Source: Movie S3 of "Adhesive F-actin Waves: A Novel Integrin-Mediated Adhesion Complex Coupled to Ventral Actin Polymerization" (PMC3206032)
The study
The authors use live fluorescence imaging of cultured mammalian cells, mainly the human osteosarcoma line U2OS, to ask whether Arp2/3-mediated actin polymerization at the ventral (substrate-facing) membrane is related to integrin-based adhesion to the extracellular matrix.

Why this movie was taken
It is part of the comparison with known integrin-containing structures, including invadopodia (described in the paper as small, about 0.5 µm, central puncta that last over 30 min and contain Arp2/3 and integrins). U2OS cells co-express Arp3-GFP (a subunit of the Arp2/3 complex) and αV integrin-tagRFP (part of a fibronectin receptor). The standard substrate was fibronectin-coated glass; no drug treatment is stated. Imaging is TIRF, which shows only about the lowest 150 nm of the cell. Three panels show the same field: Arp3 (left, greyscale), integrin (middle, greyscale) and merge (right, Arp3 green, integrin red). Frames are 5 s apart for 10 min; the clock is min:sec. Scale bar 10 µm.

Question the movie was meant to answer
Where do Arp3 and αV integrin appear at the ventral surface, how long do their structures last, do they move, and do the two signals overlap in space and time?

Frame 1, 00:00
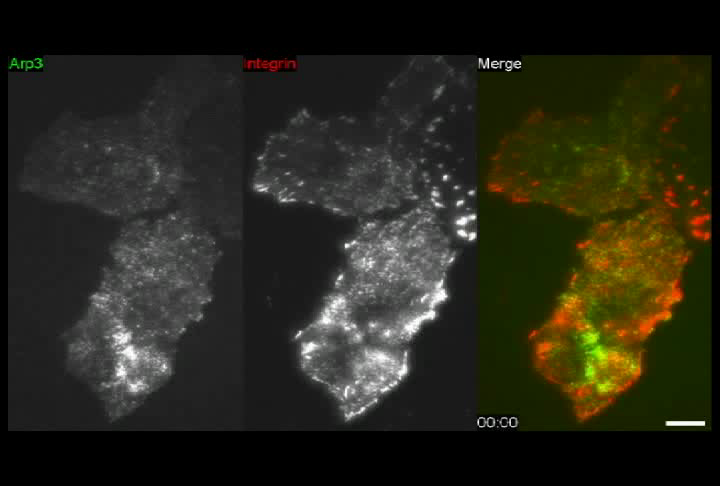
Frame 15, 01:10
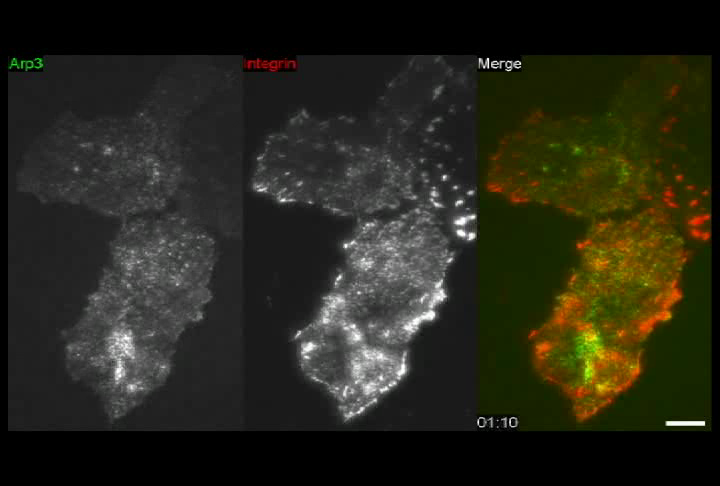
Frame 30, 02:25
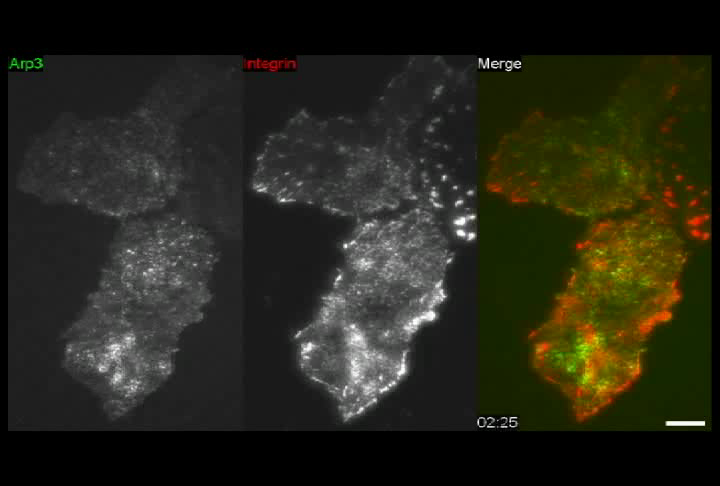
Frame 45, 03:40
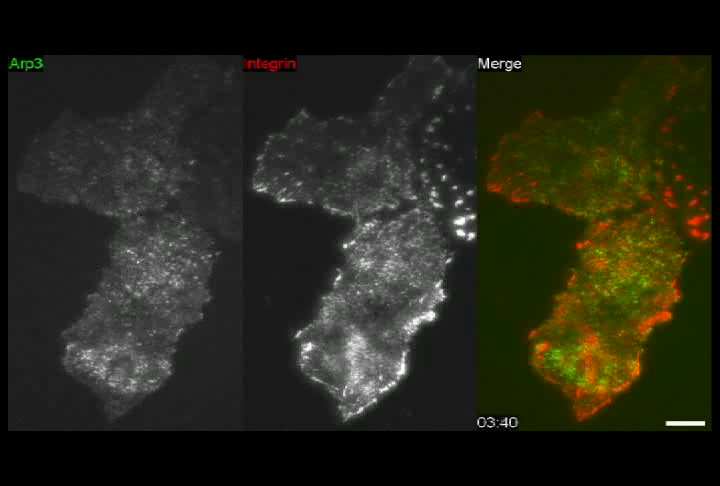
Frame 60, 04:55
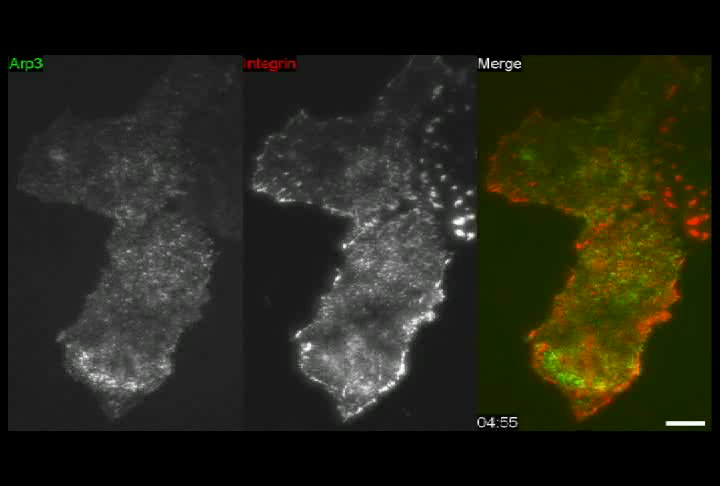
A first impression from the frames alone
ΑV integrin forms a delayed wake behind travelling Arp2/3 assemblies, then disperses in the first sites. Seen: the dense Arp3 patch moves and opens into a ring, while an integrin band rises where Arp3 was (brightest near 02:50), outlasts it, and fades after Arp3 has reached the margin. The order repeats at the crescent and U stage, on the far flank late in the movie, and in the upper cell. My notes put the delay at typically 75 to 95 s. Neither a fixed invadopodium nor a stable focal adhesion behaves this way. Inference: branched actin brings membrane or integrin into short-lived fibronectin contact, and these contacts dissolve once it has passed. Membrane height could contribute to the TIRF signal, but integrin staying high while Arp3 falls argues against height alone driving both.

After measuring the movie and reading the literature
Adhesion receptors trail moving Arp2/3 actin patches
On the underside of these bone-cancer cells, patches of the actin-building Arp2/3 complex travel along the membrane and the adhesion receptor αV integrin builds up behind them about a minute and a half later, fading again where the movie is long enough to show it; this is real, but it is the main, already quantified result of the source paper.

What is not tested comes first: this movie cannot show that branched actin causes the integrin build-up, because it has no inhibitor, membrane marker or other substrate. It can show order, travel and fading.

The order is there. At sites chosen on Arp3 alone, αV integrin peaks after Arp3 in 67 of 69 (43 of 44 in the lower cell mass, 24 of 25 in the upper cell), with a median lag of 95 s; reversing time flips the result. Neighbouring sites share waves, so this is strong evidence within one movie, not 69 independent events. A cross-correlation of overlapping regions agrees in sign but gives a shorter lag of 45 s, and about a fifth of well-correlated regions show no positive lag. Drift, bleaching, saturation and panel registration do not explain it.

The patch travels. In the narrow end it spreads into a broken ring or crescent, and integrin follows along the same path.

Fading is narrower than the order. All 6 sites visited early lose at least half of their integrin gain, but 5 of them belong to one wave; across the movie 44 of 67 do, and only 14 lose all of it. Late wakes in the upper cell and at the right flank are still rising when the movie ends.

With F-actin in place of Arp3 the order repeats clearly in Movie S2 and weakly in S1, where averaging all regions resolves no lag. S4 cannot test it.

The best explanation is the authors' adhesive F-actin wave. They report that Arp3 leads integrin by 75±27 s on assembly and 110±35 s on disassembly, show this very protein pair, repeat the order in widefield, find Arp3 absent from focal adhesions, and draw a cycle ending in disengagement. Matrix and integrin blocks reduce the waves.

One part of the first reader's reasoning fails. Integrin staying high while Arp3 falls does not count against membrane height: interference reflection shows the membrane nearing the glass together with integrin and after actin. A late membrane marker would be expected either way. Height alone is unlikely, since widefield gives the same order and αVβ3 block suppresses integrin waves more than actin waves.

The paper cites Movie S3 only for short-lived Arp2/3 puncta, so these particular waves go undescribed, but the phenomenon is its headline. The finding is real and not new.

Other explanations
1. Membrane height alone. For: integrin half-rise comes 13.7±16.4 s after IRM, not different from the 11.1±13.0 s control between integrin tags, so contact and integrin rise together. Against: widefield S2 and Fig S1 show the same order; αVβ3 block suppresses integrin waves without clear loss of actin waves. Sole cause about 10% at most, overlapping the best explanation; contributor to TIRF brightness likely. The reader's membrane-marker refutation cannot separate these.
2. Misregistration, drift, bleaching, saturation, codec: under 2%; controls in checks, time reversal in a check.
3. Tag or acquisition effect: under 2%; tag swap not significant, reversed acquisition order did not matter (paper text).
4. Invadopodia or focal adhesions: under 3% for moving bands; stable right-hand adhesions show no Arp3 swing (47-49 grey levels) and Fig S4G shows no Arp3 in focal adhesions. Edge adhesions do contaminate margin sites, but the order holds in 51 of 52 sites away from them.

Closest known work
PMC3206032 (opened; the source): same proteins, cell line, order, lag and reversal. Left as new: only the particular route of these waves in Movie S3. PMC7140849 (opened in passages): theory of basal waves from curvature-sensitive actin against a substrate; its adhesion proteins bind only when the membrane is near, but are modelled for podosomes, with no measured integrin wake. PMC2851664 (not opened, abstract only): Dictyostelium ventral actin waves with Arp2/3, myosin-IB and coronin; no integrin in the abstract shown.

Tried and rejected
Hand-picked sites gave mostly 50-90 s; replaced by the Arp3-chosen set (median 95 s). Half-rise timing in the first band is unreliable (Arp3 high at frame 1). First S1/S2 correlation had a panel offset wrong by 3-4 px; redone at 263-264 px. S1 with all regions gave no resolved lag. Brightest-10% centroid tracking followed edge adhesions and was dropped. Dispersal as a general rule rejected: 23 of 67 sites had not lost half their gain by the end.

